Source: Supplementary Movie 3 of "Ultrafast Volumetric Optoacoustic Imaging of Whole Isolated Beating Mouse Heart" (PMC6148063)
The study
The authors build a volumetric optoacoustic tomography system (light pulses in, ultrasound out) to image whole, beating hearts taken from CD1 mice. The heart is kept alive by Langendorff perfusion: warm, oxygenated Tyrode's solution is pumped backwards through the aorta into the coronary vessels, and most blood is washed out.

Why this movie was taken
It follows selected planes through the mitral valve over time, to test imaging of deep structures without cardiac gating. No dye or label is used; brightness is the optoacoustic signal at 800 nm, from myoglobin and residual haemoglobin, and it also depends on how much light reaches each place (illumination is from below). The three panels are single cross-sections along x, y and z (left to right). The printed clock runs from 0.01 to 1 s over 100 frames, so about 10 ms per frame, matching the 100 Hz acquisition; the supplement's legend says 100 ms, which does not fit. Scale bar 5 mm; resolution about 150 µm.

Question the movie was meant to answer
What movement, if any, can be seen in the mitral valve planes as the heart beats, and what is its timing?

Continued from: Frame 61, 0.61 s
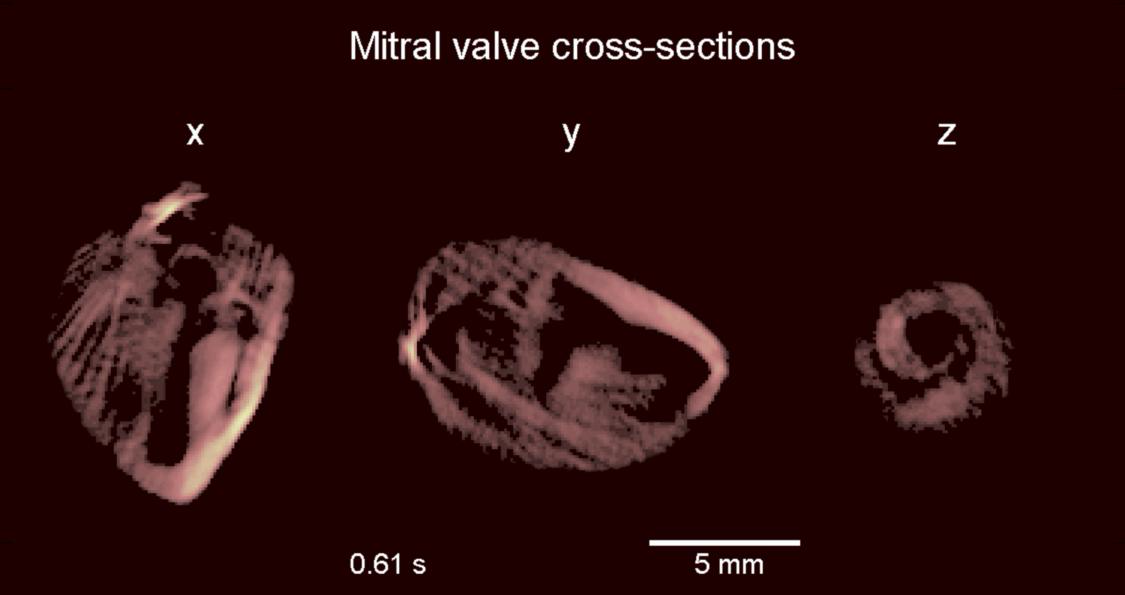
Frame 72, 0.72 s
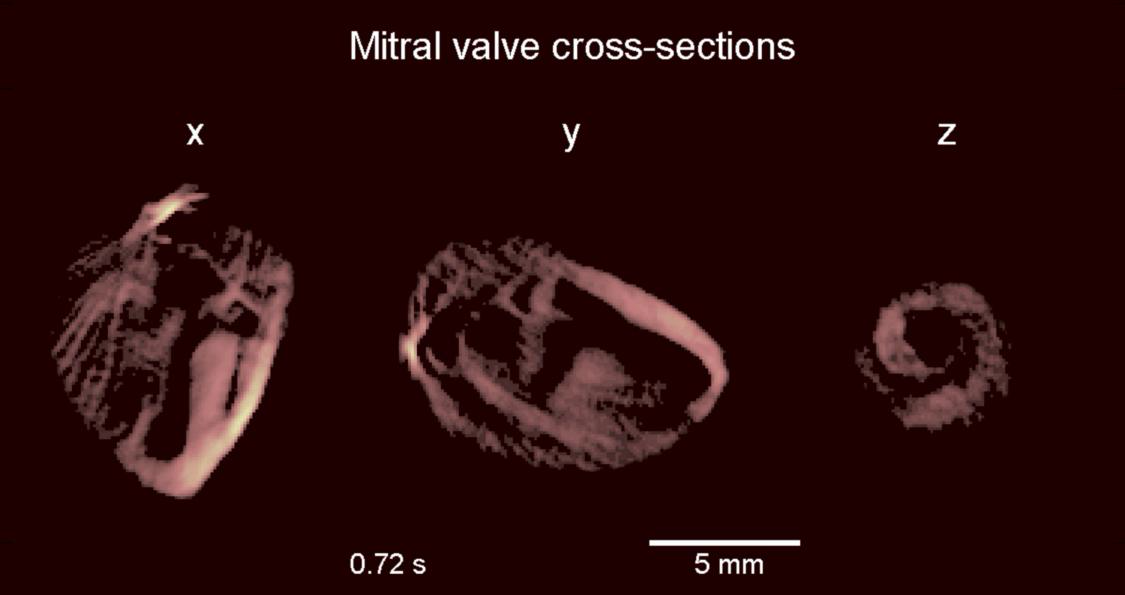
The ventricular wall ends its long thickening, but the heart shortens slightly rather than lengthening. In y, the well-lit wall keeps its bulge through 0.68 s, begins to flatten by 0.70 s and is about 1.2 mm by 0.72 s, while the tissue mass in the cavity becomes rounder. The bulge therefore lasts about 90 ms, and the thinning comes about 0.33–0.34 s after the one at 0.35–0.39 s. Wall and mitral motion thus share the same repeat.

The apex in x is farthest from the base near 0.65 s, at the height of the bulge, and about 0.2 mm nearer by 0.72 s, with hardly any change in y. The same pairing was seen at 0.31–0.36 s. A contraction ending in relaxation would do the opposite, so the bulge is probably twist or sliding that carries thicker wall through the plane while the valve stands in its returned position.

The mitral apparatus makes no fast step. The z lumen stays open and the forked basal tissue persists in y; the arch in x breaks up, partly as weak signal fades. The next step is expected near 0.80 s.

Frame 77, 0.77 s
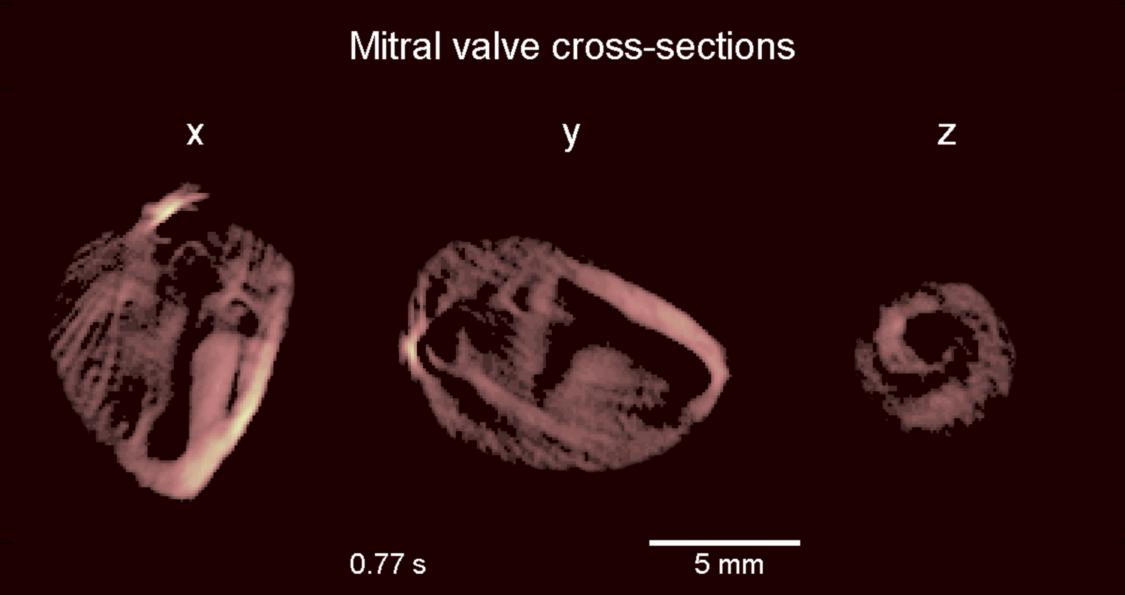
The ventricle and mitral apparatus are in a quiet phase, with no clear contraction or valve step from 0.72 to 0.77 s. In y, the well-lit wall stays slim, and the forked basal stub and rounded tissue mass keep their positions. The papillary muscle holds its outline in x, the z lumen stays open, and the apex keeps its small shift toward the base.

The stub has now persisted through both a thick and a thin wall, as it did at about 0.28–0.43 s. If the thinning is relaxation, falling ventricular pressure has not visibly moved the leaflets. They may already be open, or too little fluid may cross the valve to move them; twisting may also have changed the wall without a pressure change.

Poorly absorbing tissue gradually fills in across all three planes without displacement, so detection is probably improving. The arch in x becomes more continuous in place, so its break-up by 0.72 s was mainly lost signal.

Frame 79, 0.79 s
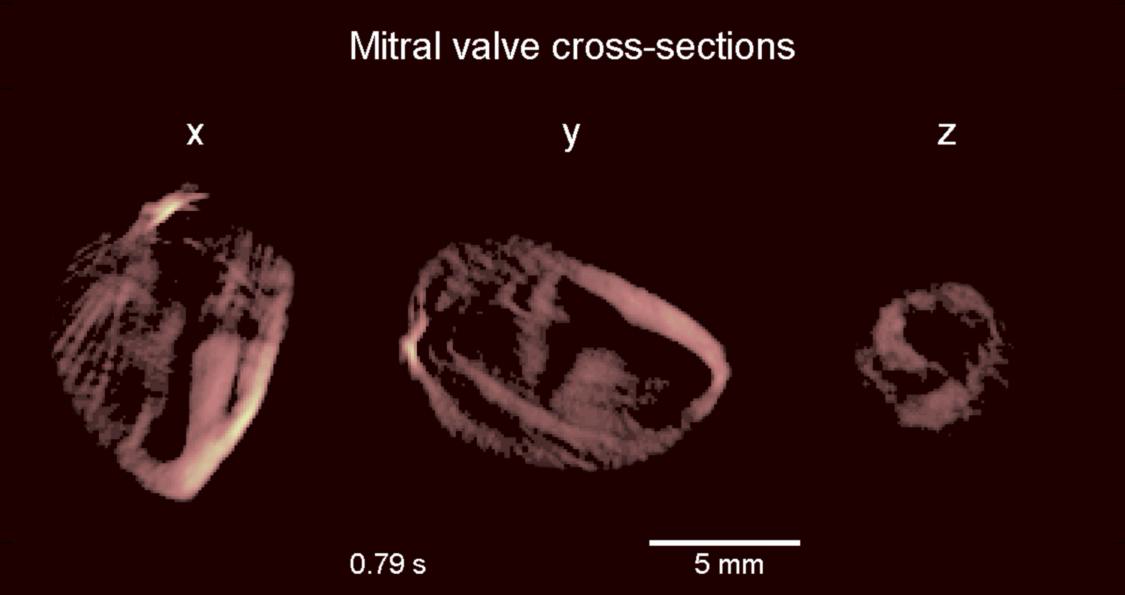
The mitral apparatus probably begins its third fast step, and the ventricular wall starts to thicken with it. In y, the prong on the basal stub thins at 0.78 s; by 0.79 s the fork has become a smoother band with a short tip, a few tenths of a millimetre nearer the base. The well-lit wall is still slim at 0.78 s and begins to bulge into the cavity at 0.79 s.

This comes about 0.34 s after the second step began, so three onsets now support a regular rhythm near 175 repeats per minute. Basal leaflet movement with wall thickening fits rising ventricular pressure pushing the leaflets toward the atrium, but twisting of the heart through the plane could produce both.

The step is incomplete: no curled tissue has entered the z lumen, and the papillary muscle and apex hold their positions. Weak tissue fades in all planes, so losing the x arch is poor evidence of motion; fading cannot explain the thicker wall.

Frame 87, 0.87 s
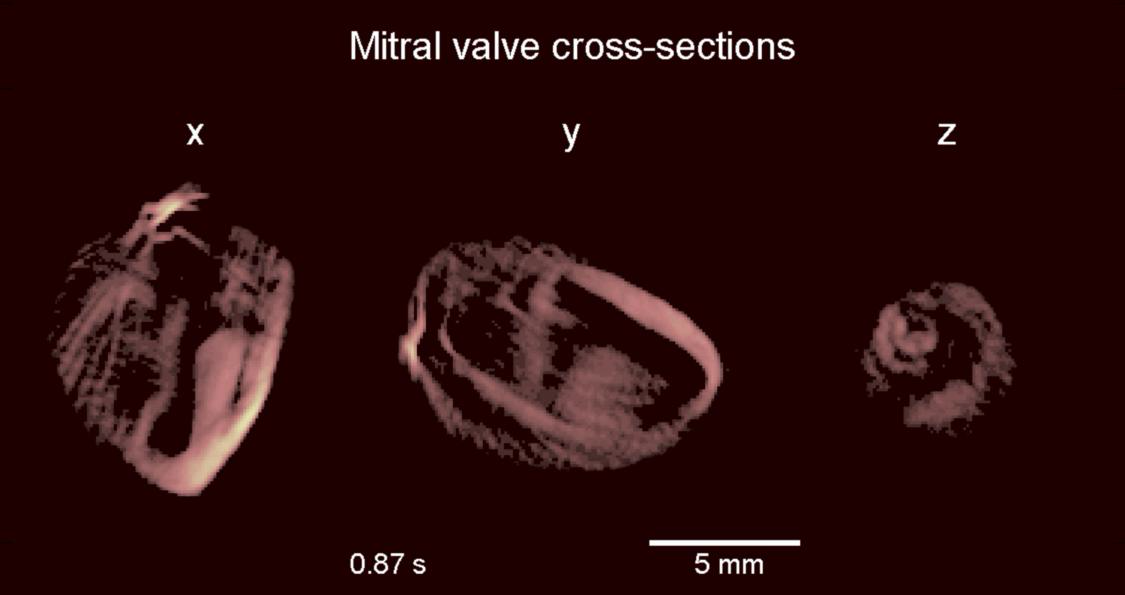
The mitral apparatus completes its third fast step by 0.80 s, within about 20 ms, and then holds to 0.87 s. In y, the short-tipped band becomes the continuous curve along the basal end, and curled tissue enters the z lumen. All three steps thus reach the same arrangement about 0.33–0.34 s apart. The z curl later looks more ring-like, and the basal strand in x grows clearer as weak tissue fills in, so better detection may explain part of both.

The ventricle, by contrast, keeps moving. The wall peaks near 1.4 mm at 0.81 s, begins to thin and is about 1.1 mm by 0.87 s, again the brief thickening that follows a step. Meanwhile the apex in y draws about 0.3 mm toward the base, with more than 0.1 mm in x, and the papillary muscle closes the gap to the wall. The base stays still, and this shortening now repeats after all three steps, so the hold more likely spans systole, with the leaflets closed at the base. The wall thinning is then probably an effect of twist or tilt through the plane. Pressure and leaflet contact are still not shown.

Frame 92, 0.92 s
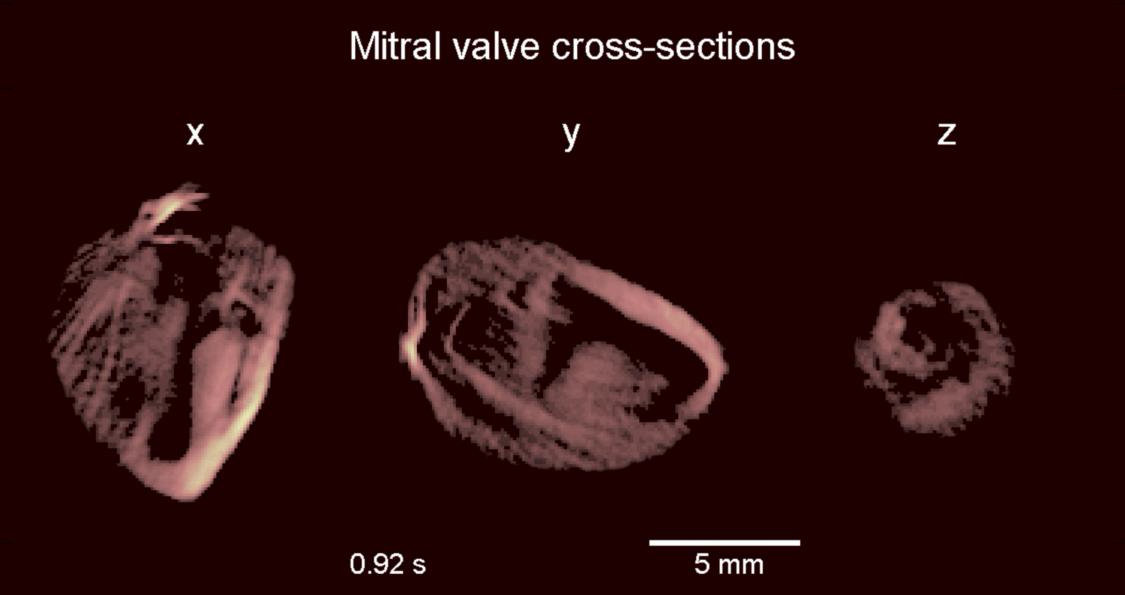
The mitral apparatus probably begins its third return move at 0.92 s, after holding for about 110 ms. Through 0.91 s the smooth basal band in y, the bent strand in x and the curled z tissue keep their forms. Then the band becomes shorter and more angular, the strand flattens toward the base, and the inner part of the z curl disappears, leaving a crescent. Weakly absorbing muscle fills in at the same time, so lost detectability cannot explain the opening curl. Earlier returns began near 0.25 and 0.58 s, so both directions of movement now repeat every 0.33–0.34 s.

The ventricle lengthens first: from about 0.89 s the apex moves away from the base by nearly 0.2 mm in x and y, while the y wall stays slim until a slight thickening at 0.92 s and the papillary muscle still lies close to the wall. Relaxation before the leaflets switch would give this order and favours opening; tilting could also move the apex, and the frames do not show the leaflet edges parting.

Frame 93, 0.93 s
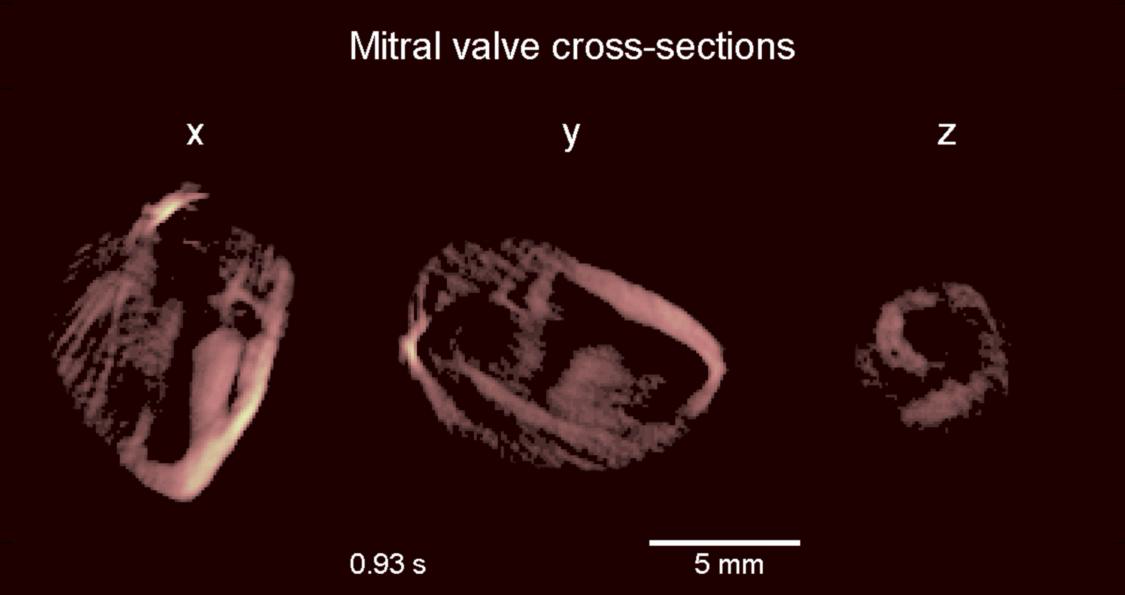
The mitral apparatus probably reaches the end of its third return move, within about 20 ms of its start. In y, most of the angular basal band is lost and a short forked stub remains; in x, the strand near the base breaks into specks, and in z the last tissue inside the lumen clears, leaving a smooth crescent beside an open space. The same stub appeared at 0.26 s, two repeats of about 0.33–0.34 s earlier, so the valve region keeps a regular rhythm near 180 per minute.

Weak muscle fades in all three planes, so some of this loss is detectability. A few specks remain on the band's former path, and one prong lies where faint tissue already was, so the leaflet may have left the plane or dimmed rather than swung visibly.

The y wall has not clearly thickened and the apex stays well away from the base, so the leaflets have switched in a heart that has already lengthened. That suits opening during relaxation, without proving it.

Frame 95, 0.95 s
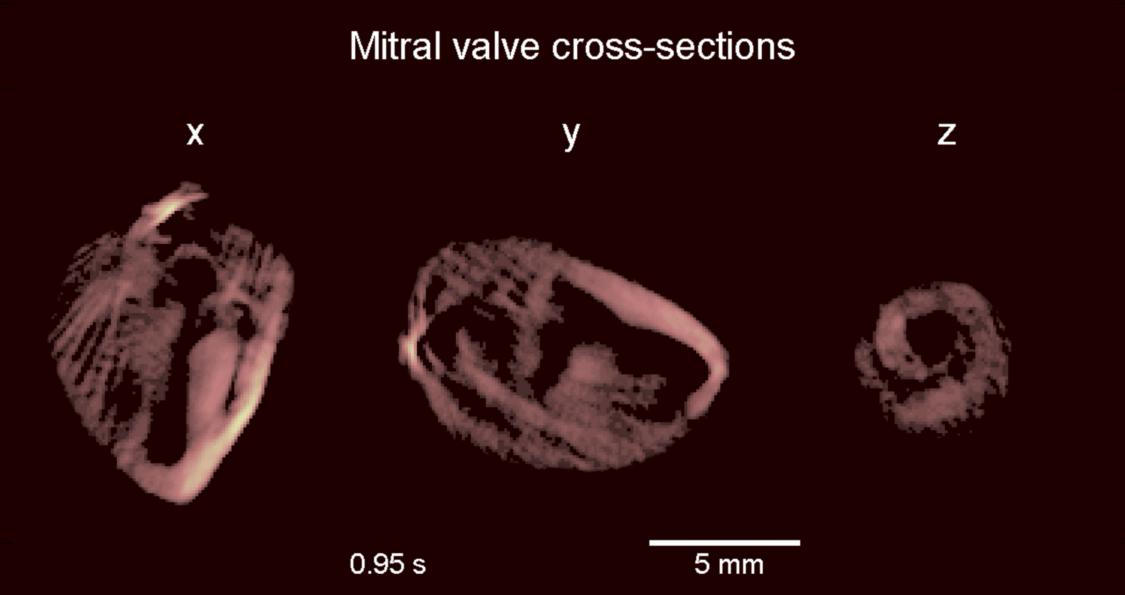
The ventricular wall begins its next thickening, about 20 ms after the mitral return move ended, in a heart that is still lengthening. In y, the well-lit wall is about 1.2 mm at 0.93 s and pushes a bulge of nearly 1.4 mm into the cavity by 0.95 s, while the tissue mass opposite narrows to a small rounded top. Weak muscle is filling in over the same frames, so that shrinkage is not lost signal; muscle is probably sliding or twisting through the plane. The same sequence began near 0.28 and 0.60 s, so the valve return has now led this thickening in three repeats.

The apex in x moves slightly farther from the base, by about 0.1 mm, so shortening is absent and contraction is an unlikely cause. Recoil or filling after the leaflets return fits better. The papillary tip tapers in x, as it did before.

The basal arch in x and the prong on the y stub re-emerge close to where traces already lay, so the leaflet had partly dimmed at 0.93 s. The z lumen stays open, giving no evidence of leaflet coaptation in that plane.

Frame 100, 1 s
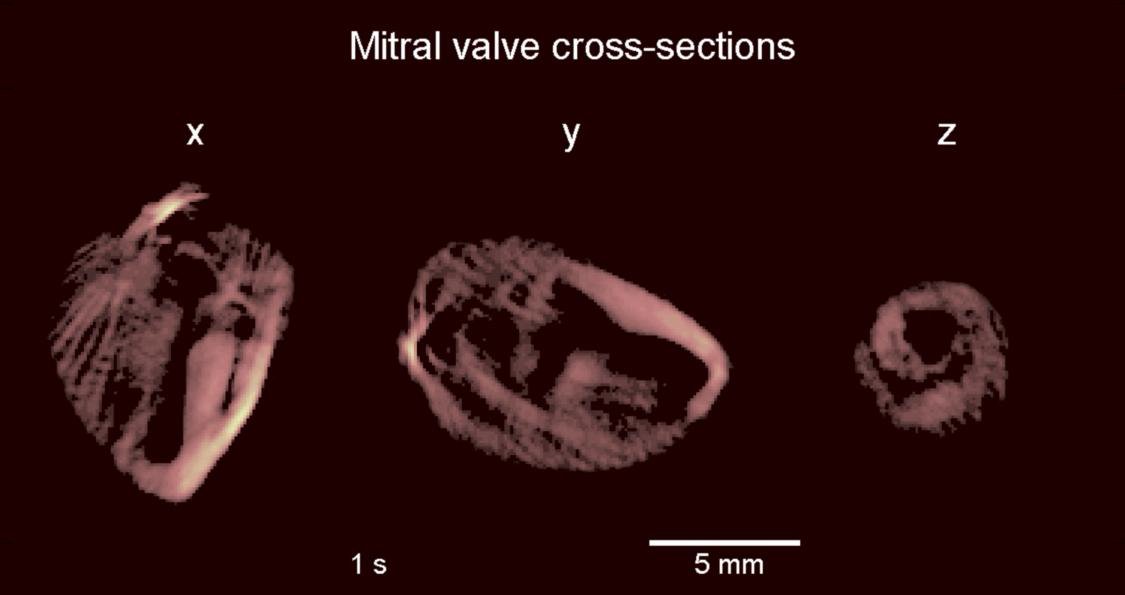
The ventricle keeps its thick-walled, long-axis-extended state to the end of the movie. In y, the well-lit wall reaches about 1.5 mm by 0.97 s and keeps this bulge to 1 s. The tissue mass opposite stays narrower than at 0.95 s even when weak signal recovers at 0.98 s, so muscle has probably slid or twisted through the plane. In x, the papillary muscle becomes slimmer and more separate from the wall, and the apex stays far from the base through 0.98 s, then draws slightly nearer by 1 s. An extended heart with a slim papillary muscle suits diastole better than contraction, and the thick wall is then probably a part of the muscle turned into this plane.

The mitral apparatus makes no new fast step: the forked stub persists and the z lumen stays open, while breaks in the x arch and the y crossing column partly follow fluctuating detectability. This phase resembles 0.01 s, three repeats of about 0.33 s earlier.

The movie therefore supports rhythmic valve-region motion near 180 repeats per minute, with roughly 20 ms switches in each direction. The step toward the base is more likely closure, because the ventricle shortens after it, and the return is more likely opening, because the ventricle lengthens around it. Without pressure records or visible coaptation this stays an inference, and tissue crossing fixed planes remains possible.

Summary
In a working mouse heart, cardiomyocyte shortening raises ventricular pressure, the mitral leaflets close, and papillary muscles hold them through the chordae; relaxation reopens the valve. In this perfused heart, the valve region, probably thin leaflet and chordal tissue, switched between two arrangements about every 0.335 s.

A fast step at 0.11–0.13, 0.45–0.47 and 0.78–0.80 s placed a smooth band near the base and curled tissue in the z lumen. After a hold of about 110–120 ms, a return at 0.25–0.26, 0.58–0.59 and 0.92–0.93 s left a short forked stub and an open lumen.

The ventricle moved with the valve. The apex drifted slightly away from the base before each step, drew about 0.3 mm toward it in y during each hold, and moved back before or during each return, while the bright base stayed still. The papillary muscle lay close to the wall during the holds and apart from it between them. Brief wall thickening accompanied each step. A longer thickening, to about 1.5 mm, followed each return with the x apex farthest from the base; it lasted 70–90 ms twice and was still under way at 1 s. It is therefore probably twist or sliding through the plane rather than contraction. Poorly lit muscle also faded in and out with detectability.

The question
The movie shows rhythmic tissue movement in the mitral planes: three steps and three returns, each taking about 10–20 ms, repeating every 0.33–0.34 s (about 180 per minute). The smooth basal band and z curl at 0.87 s contrast with the stub and open lumen at 0.26 s. The closely matching 0.01 and 1 s frames, 0.99 s apart, fit three repeats.

The direction is inferred. Shortening after each step and lengthening around each return make the step more likely closure, the hold systole and the return opening. Coaptation is unresolved, pressure and ECG are absent, and fixed planes cannot exclude whole tissue sliding through them. Timing is limited to about 10 ms.

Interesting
1. The apex shortening repeats after all three steps and is about twice the resolution in y, so reading the hold as systole has moderate support. Against it, the apex also swings sideways by up to about 0.3 mm in x, so rocking contributes, and the y wall is thickest outside the hold. Three-dimensional strain tracking with left ventricular pressure would test it.

2. A compact round knot, about 1.2 mm across, fills part of the z lumen in single frames at 0.46 and 0.58 s, as the step completes and as the return begins. The arrangement in x and y also matches, so tissue probably retraces one path through the plane. The first and third cycles may miss it because the repeat is about 33.5 frames, which shifts their sampling by half a frame. It could be a bulging leaflet, or chordal or papillary tissue; its identity is uncertain. Faster acquisition through adjacent planes, then histology, could identify it.

3. The repeat is slow but not out of range: isolated mouse hearts in another study averaged 267 ± 67 beats per minute (PMC10663365). The wall thickens twice per repeat, yet the heart shortens along y only once, which makes two beats per repeat unlikely. Cooling or slowed conduction could lower the rate. ECG, temperature control and pacing would separate these.

